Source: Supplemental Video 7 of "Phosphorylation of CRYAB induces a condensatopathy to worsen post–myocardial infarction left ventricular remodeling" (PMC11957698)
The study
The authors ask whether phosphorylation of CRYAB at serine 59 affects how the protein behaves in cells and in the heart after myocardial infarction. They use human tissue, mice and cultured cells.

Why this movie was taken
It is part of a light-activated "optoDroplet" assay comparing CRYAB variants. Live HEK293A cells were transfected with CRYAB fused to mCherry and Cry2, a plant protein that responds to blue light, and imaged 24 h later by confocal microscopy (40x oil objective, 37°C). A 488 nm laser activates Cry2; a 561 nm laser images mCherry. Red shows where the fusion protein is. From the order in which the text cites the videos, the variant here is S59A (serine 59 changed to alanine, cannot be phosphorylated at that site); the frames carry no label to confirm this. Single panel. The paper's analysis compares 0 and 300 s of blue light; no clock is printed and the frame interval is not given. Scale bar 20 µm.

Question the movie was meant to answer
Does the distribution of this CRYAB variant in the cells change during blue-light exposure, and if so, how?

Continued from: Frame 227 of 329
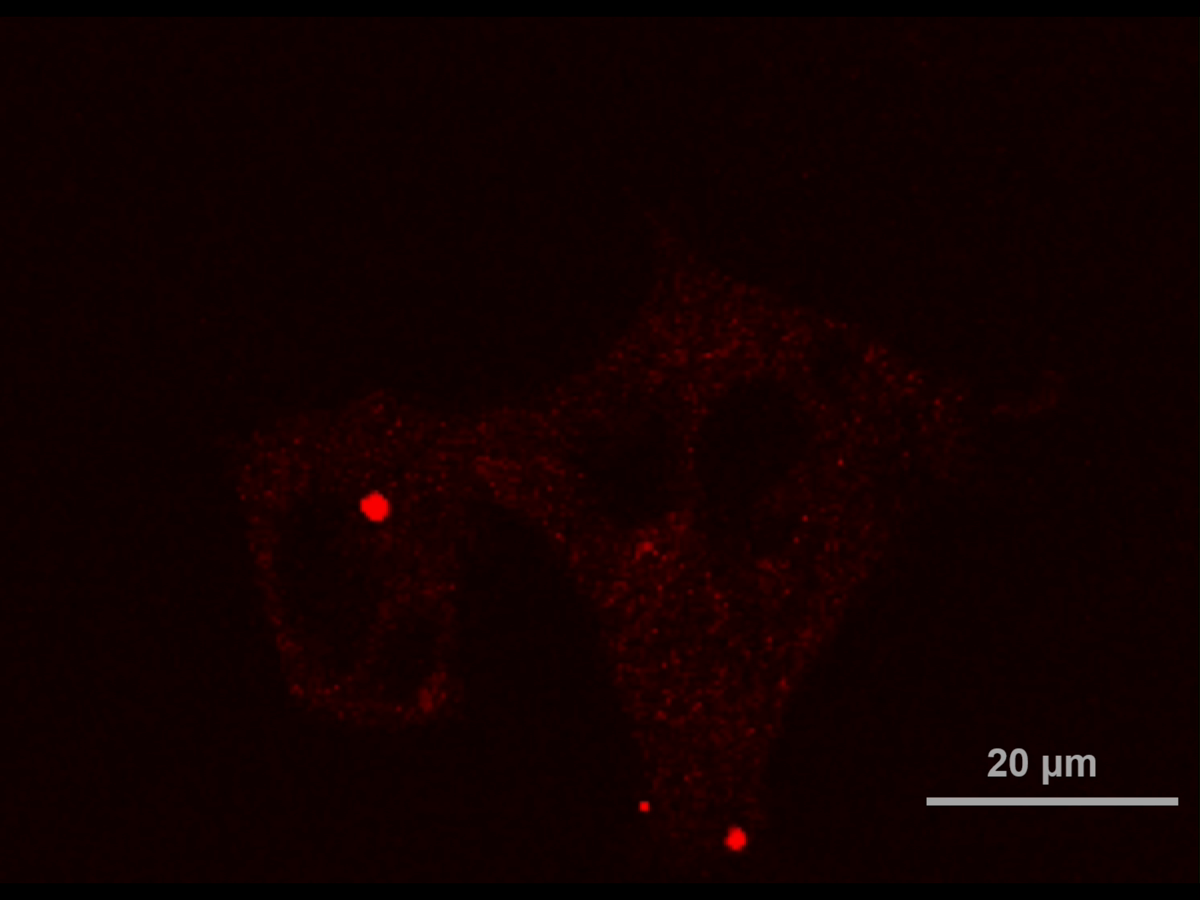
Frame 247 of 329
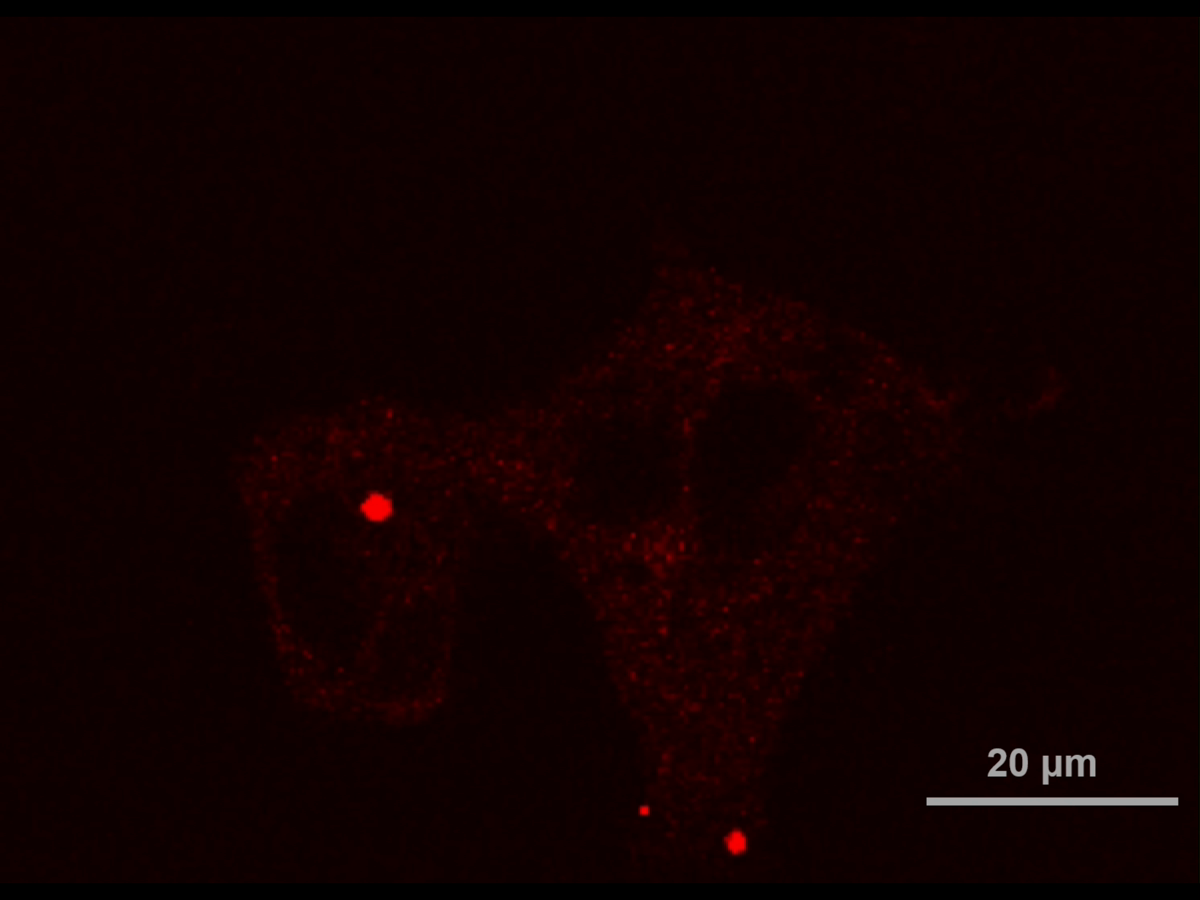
The CRYAB fusion loses one of its two candidate concentrations. The enrichment at the left cell's lower inner corner stays bright through two more distinct images, then flattens into the cell's ordinary thin rim and does not return. An assembly driven by activated Cry2 should hold or grow if the light continues, so its loss favours a membrane fold or vesicle-rich pocket, though a loose, reversible cluster could also disperse this way.

Under the cleft between the presumed nuclei, the tight cluster from my last note also fails to hold: it spreads into a band, becomes diffuse, then re-forms as a brighter patch through the last three distinct images. The location endures while the grains rearrange, so this remains a denser cytoplasmic zone rather than a maturing condensate. A bright point lower in the same mass has no lasting support.

The old bodies stay separate and similar in size, the two at the narrow end drifting about 0.3 µm toward the tip. Most CRYAB remains dispersed.

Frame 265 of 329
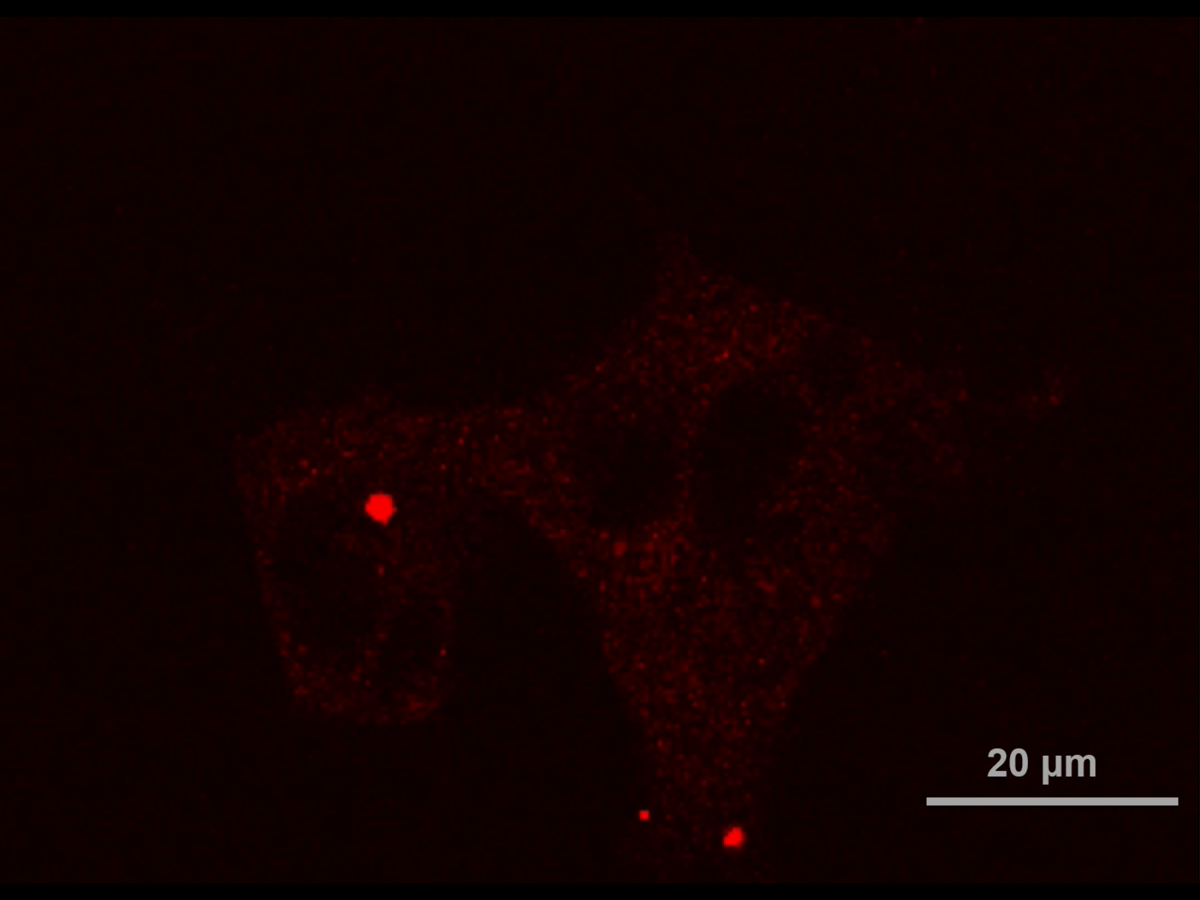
The CRYAB fusion again concentrates briefly against the nearer presumed nucleus of the larger mass, then loosens. The patch tightens under the cleft into a wedge hugging the nuclear border, with a few grains brighter than the rest, and in the next distinct images it spreads into a broad grainy area with the bright grains lost. Clusters that activated Cry2 keeps feeding should coarsen instead of scattering, so this still fits a dense perinuclear zone sampled at slightly different focus, although small, reversible CRYAB clusters remain possible.

The left cell's lower inner corner stays an ordinary rim, which supports dropping that site.

At the narrow end, the larger body moves back from the tip by about 0.5 µm while the small one moves slightly toward it. The drift in my last note was therefore local jostling, not shared transport. None of the three old bodies fuses or clearly grows, and most of the fusion remains dispersed.

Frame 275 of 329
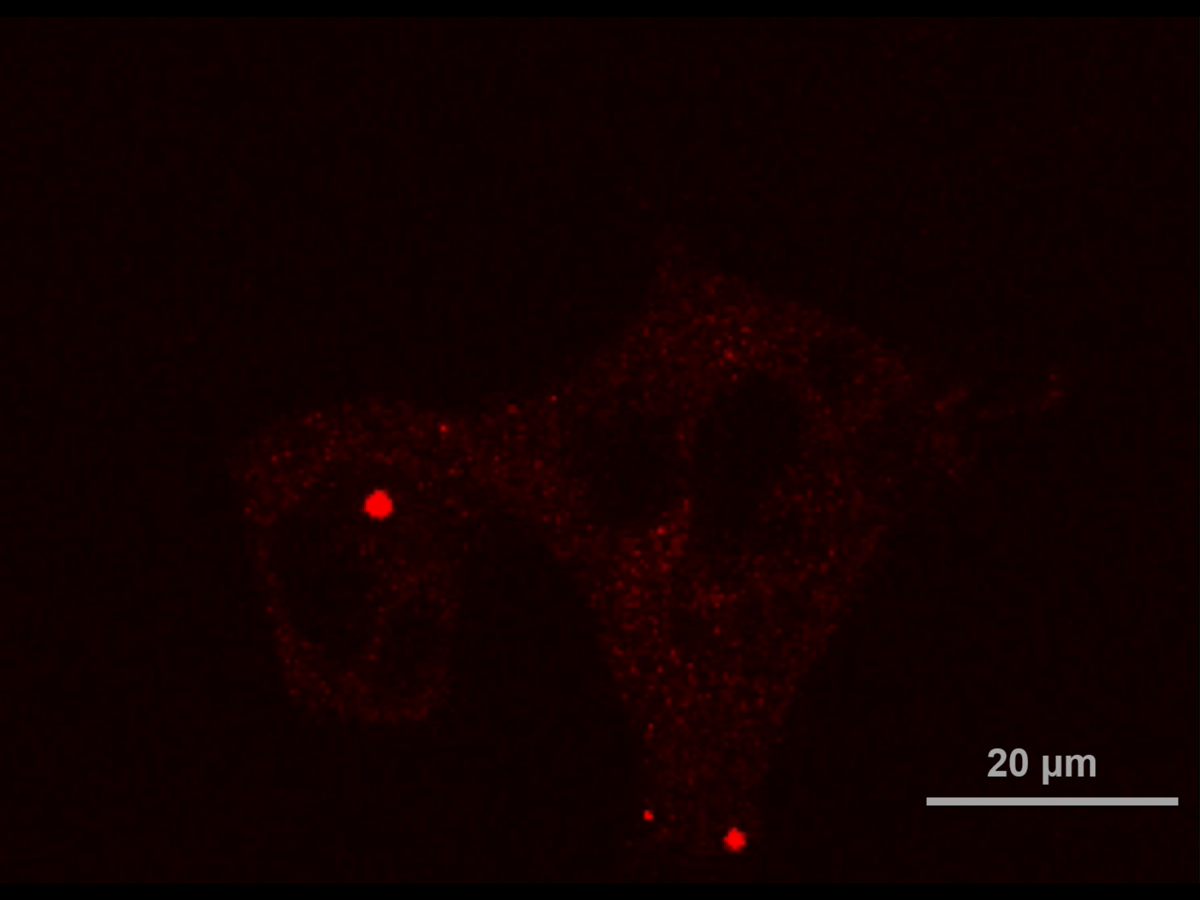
The CRYAB fusion is again denser in the cleft between the two presumed nuclei of the larger mass, so the loosening in my last note was temporary. The signal first tightens at the base of the cleft as the nuclei sharpen, then forms a wedge running up between them and down the cell's inner edge. Its grains rearrange between the only two new distinct images, which fits crowded perinuclear cytoplasm at varying focus better than a growing condensate, though small, exchanging Cry2 clusters remain possible.

A bright point above the far nucleus is clear in the first image but not in the second, where another appears at the left cell's end of the bridge. Neither has lasted long enough to count as assembly.

The old bodies remain separate, drifting about 0.4 µm or less. The larger one at the narrow end ends rounder, but its outline has fluctuated before, so this is weak evidence for liquid-like relaxation. Most CRYAB remains dispersed.

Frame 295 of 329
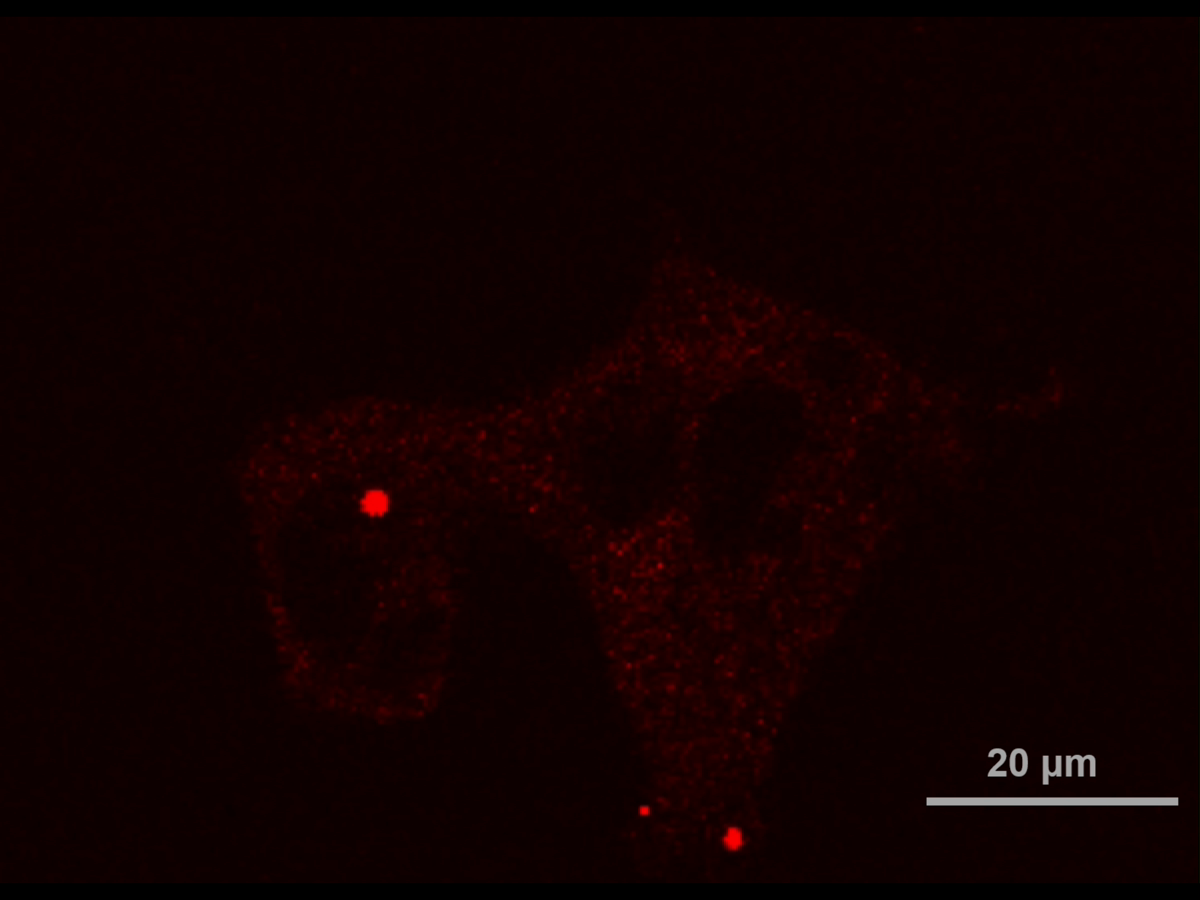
The CRYAB fusion still shows no lasting light-driven assembly, now about nine-tenths of the way through the movie (roughly 270 s if it spans the 300 s evenly). The bright point at the left cell's end of the bridge is gone in the next distinct image, so I drop it. Above the nuclei, several grains sharpen across two distinct images, then weaken. They lie at the two places, about 2.5 µm apart, where faint points have recurred since the early images. That makes them more than noise, but they look like small fixed pools of fusion, perhaps on vesicles or clients, whose brightness flickers with sampling and focus.

The juxtanuclear signal withdraws from the cleft and ends as a patch under the nearer nucleus, its grains lining the nuclear border. Meanwhile the left cell's second dark area loses contrast, so changing focus probably contributes.

The old bodies stay separate, with drift below 0.5 µm. The larger one at the narrow end is now slightly elongated, so its rounding in my last note was not liquid-like relaxation that held. Most CRYAB remains dispersed.

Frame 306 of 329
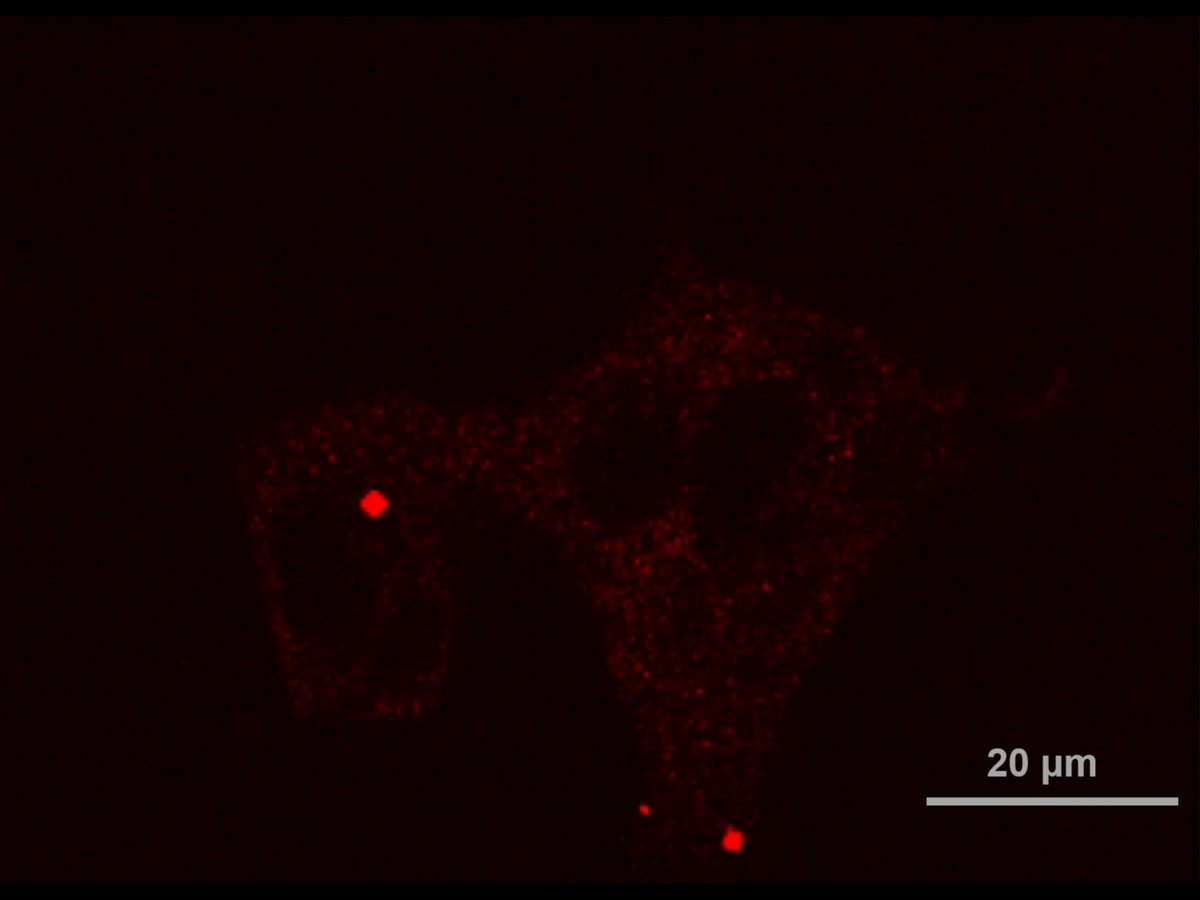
The CRYAB fusion stays dispersed, and the only candidate for new assembly is weak. A grain in the central cytoplasm below the nuclei holds nearly the same position across both new distinct images, unlike most earlier specks, but it ends smaller and fainter. A condensate fed by light-activated Cry2 should hold or brighten, so this could be a short-lived CRYAB cluster, a small vesicle-associated pool or a coincidence of noise.

The juxtanuclear signal tightens at the base of the cleft, then spreads into a looser band with fine streaks reaching toward the far nucleus. This again looks like protein filling crowded perinuclear cytoplasm, without a body maturing there. New grains on the far nucleus's outer side, and a small dark spot of about 2 µm beneath it that might be a vacuole, each rest on one image.

The old bodies barely move and do not fuse. The two larger ones end with more angular outlines, a change too small to show CRYAB uptake.

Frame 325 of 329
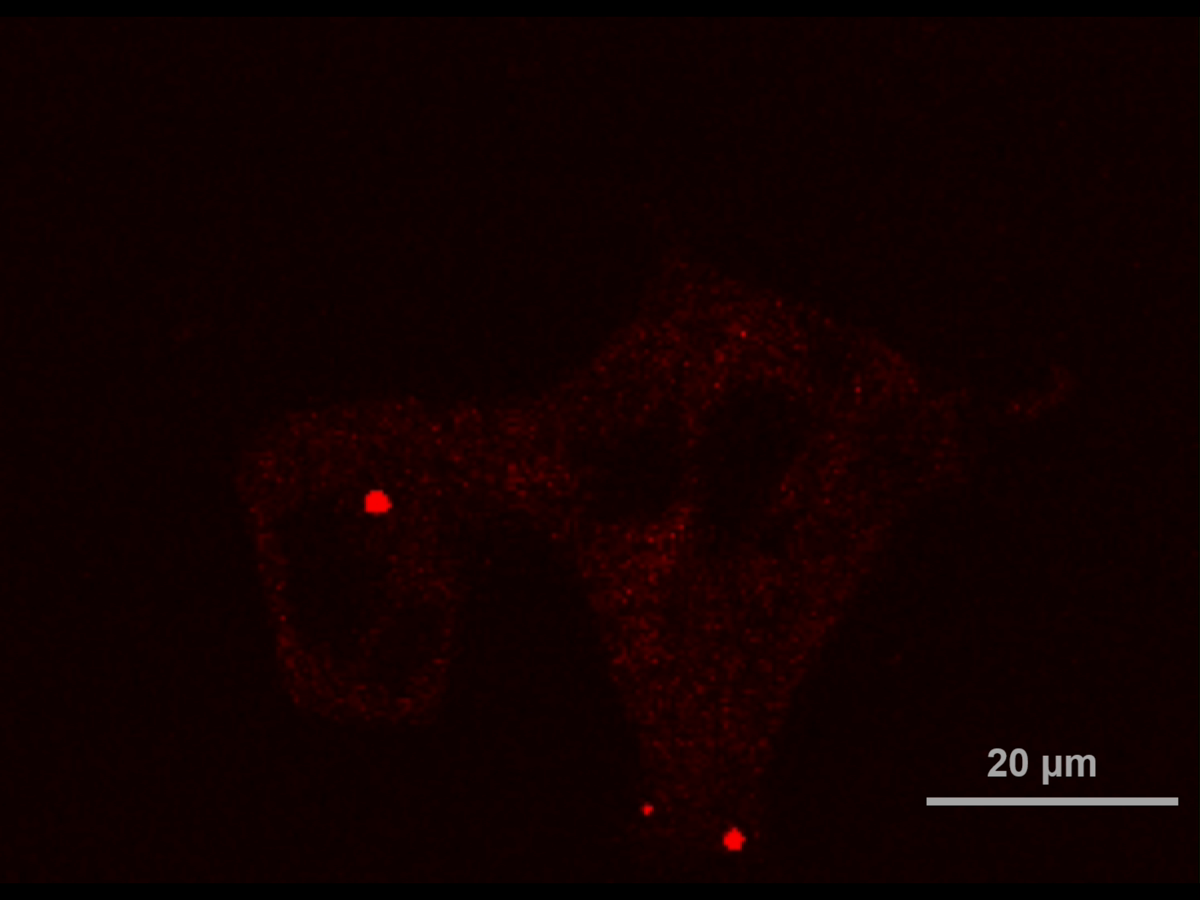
The CRYAB fusion stays mostly dispersed to the end, with three old bodies and no lasting new condensate. Only two new distinct images appear here; the movie then closes on its opening image again, grain for grain, as a looped recording would. In the last new image the old bodies lie within about 0.1 µm of their opening positions, whereas they had jumped 0.6-0.9 µm just after the opening image. The opening image therefore most likely belongs at the end of the series, and the true early state is the image that followed it.

Read in that order, the two bodies at the narrow end drift about 1 µm closer over the whole series but never fuse, and the left cell's body does not end larger than it began. Clustered Cry2 has not visibly carried this variant, probably S59A, past the threshold for resolvable assembly. Low expression or sub-resolution clusters could also explain that, and these few cells cannot show how other variants behave.

The juxtanuclear signal changes from a rounded patch below the cleft to a wedge along the nearer nucleus and inner cell edge, its grains still rearranging. Bright points above the nuclei lie at the two standing sites about 2.5 µm apart, so an apparent 2 µm shift is one site outshining the other and not a moving particle. The central grain and small dark spot from my last note are not sustained, so I drop both.

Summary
CRYAB is a small heat-shock chaperone that forms exchanging oligomers and binds misfolded clients. Fused to mCherry-Cry2, it should gain valency in blue light, so condensates form if its own contacts add enough cohesion. Here most fusion protein stays dispersed in HEK293A cytoplasm and largely out of the presumed nuclei, and its mean cytoplasmic signal stays level throughout. Three compact bodies are present in every image and never fuse; the two at the narrow end drift from about 8.3 to 7.2 µm apart. A zone beside the nearer nucleus of the larger mass is denser from the first image to the last (about 1.4-2 times the cytoplasm further down the cell), but its grains rearrange and no lasting condensate matures.

The recording loops: from frame 320 it repeats the frame 1 image. By body positions and overall resemblance, frame 1 fits directly after frame 315 and not before frame 6, so it is most likely the last image of the series shown first. The real sequence is then about 66 images, frame 6 onward. The apparent jump of the bodies between frames 1 and 6 is that splice. With no clock, times remain estimates.

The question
No lasting change in distribution is visible: from frame 6 to frame 319 this variant, probably S59A, stays mostly dispersed and adds no stable body. Candidates at frames 81, 110, 139 and 306 did not last. A brief enrichment at the left cell's lower inner corner, about three times its usual signal at frame 198, lingers weakly to about frame 237 and is gone by 247.

The same kind of assay can show droplets: in videos 5 and 6 of this set, compact bodies multiply to more than 60 in the imaged field, whereas in video 8 large bodies present at the start persist without clear increase and video 1 stays diffuse. Those videos are unlabelled too, so I do not assign variants. This movie argues against abundant, resolvable droplets in these few cells, but dim, noisy signal could hide small clusters and saturation hides brightening of the old bodies. It cannot alone show that losing serine 59 phosphorylation causes the weak response; purified S59A in fact forms slightly larger oligomers than wild type (PMC12204343), so small-oligomer assembly and condensation may be separate steps.

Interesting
1. The left cell's old body shows no net growth. It measures about 2.25 µm at frame 6, 2.4-2.5 µm near frames 149 and 252, and 2.2 µm at frame 315. A slow focus drift is the simplest reading, though reversible uptake is possible. Unsaturated z-stacks with a no-light control would test this.

2. The fusion is always denser beside the nearer nucleus, most strongly near frame 190. It may bind clients near the microtubule-organising centre, form small exchanging clusters, or simply fill thicker cytoplasm. I am sure of the location, unsure of the cause. Its presence from the first images makes light an unlikely origin. A volume marker, centrosome and client labels, and nocodazole would separate these.

3. Two faint points above the nuclei, about 2.5 µm apart, recur at fixed places through the whole movie. They may be small vesicle-bound or client-bound pools. I am confident they are not noise, but their nature is unknown. Lysosome and p62 labels would help.

4. The compact bodies coexist with dispersed protein that does not visibly condense. They may be older aggregates holding misfolded clients, or condensates seeded by ambient light. FRAP, ubiquitin staining and dark-kept cells would distinguish these.

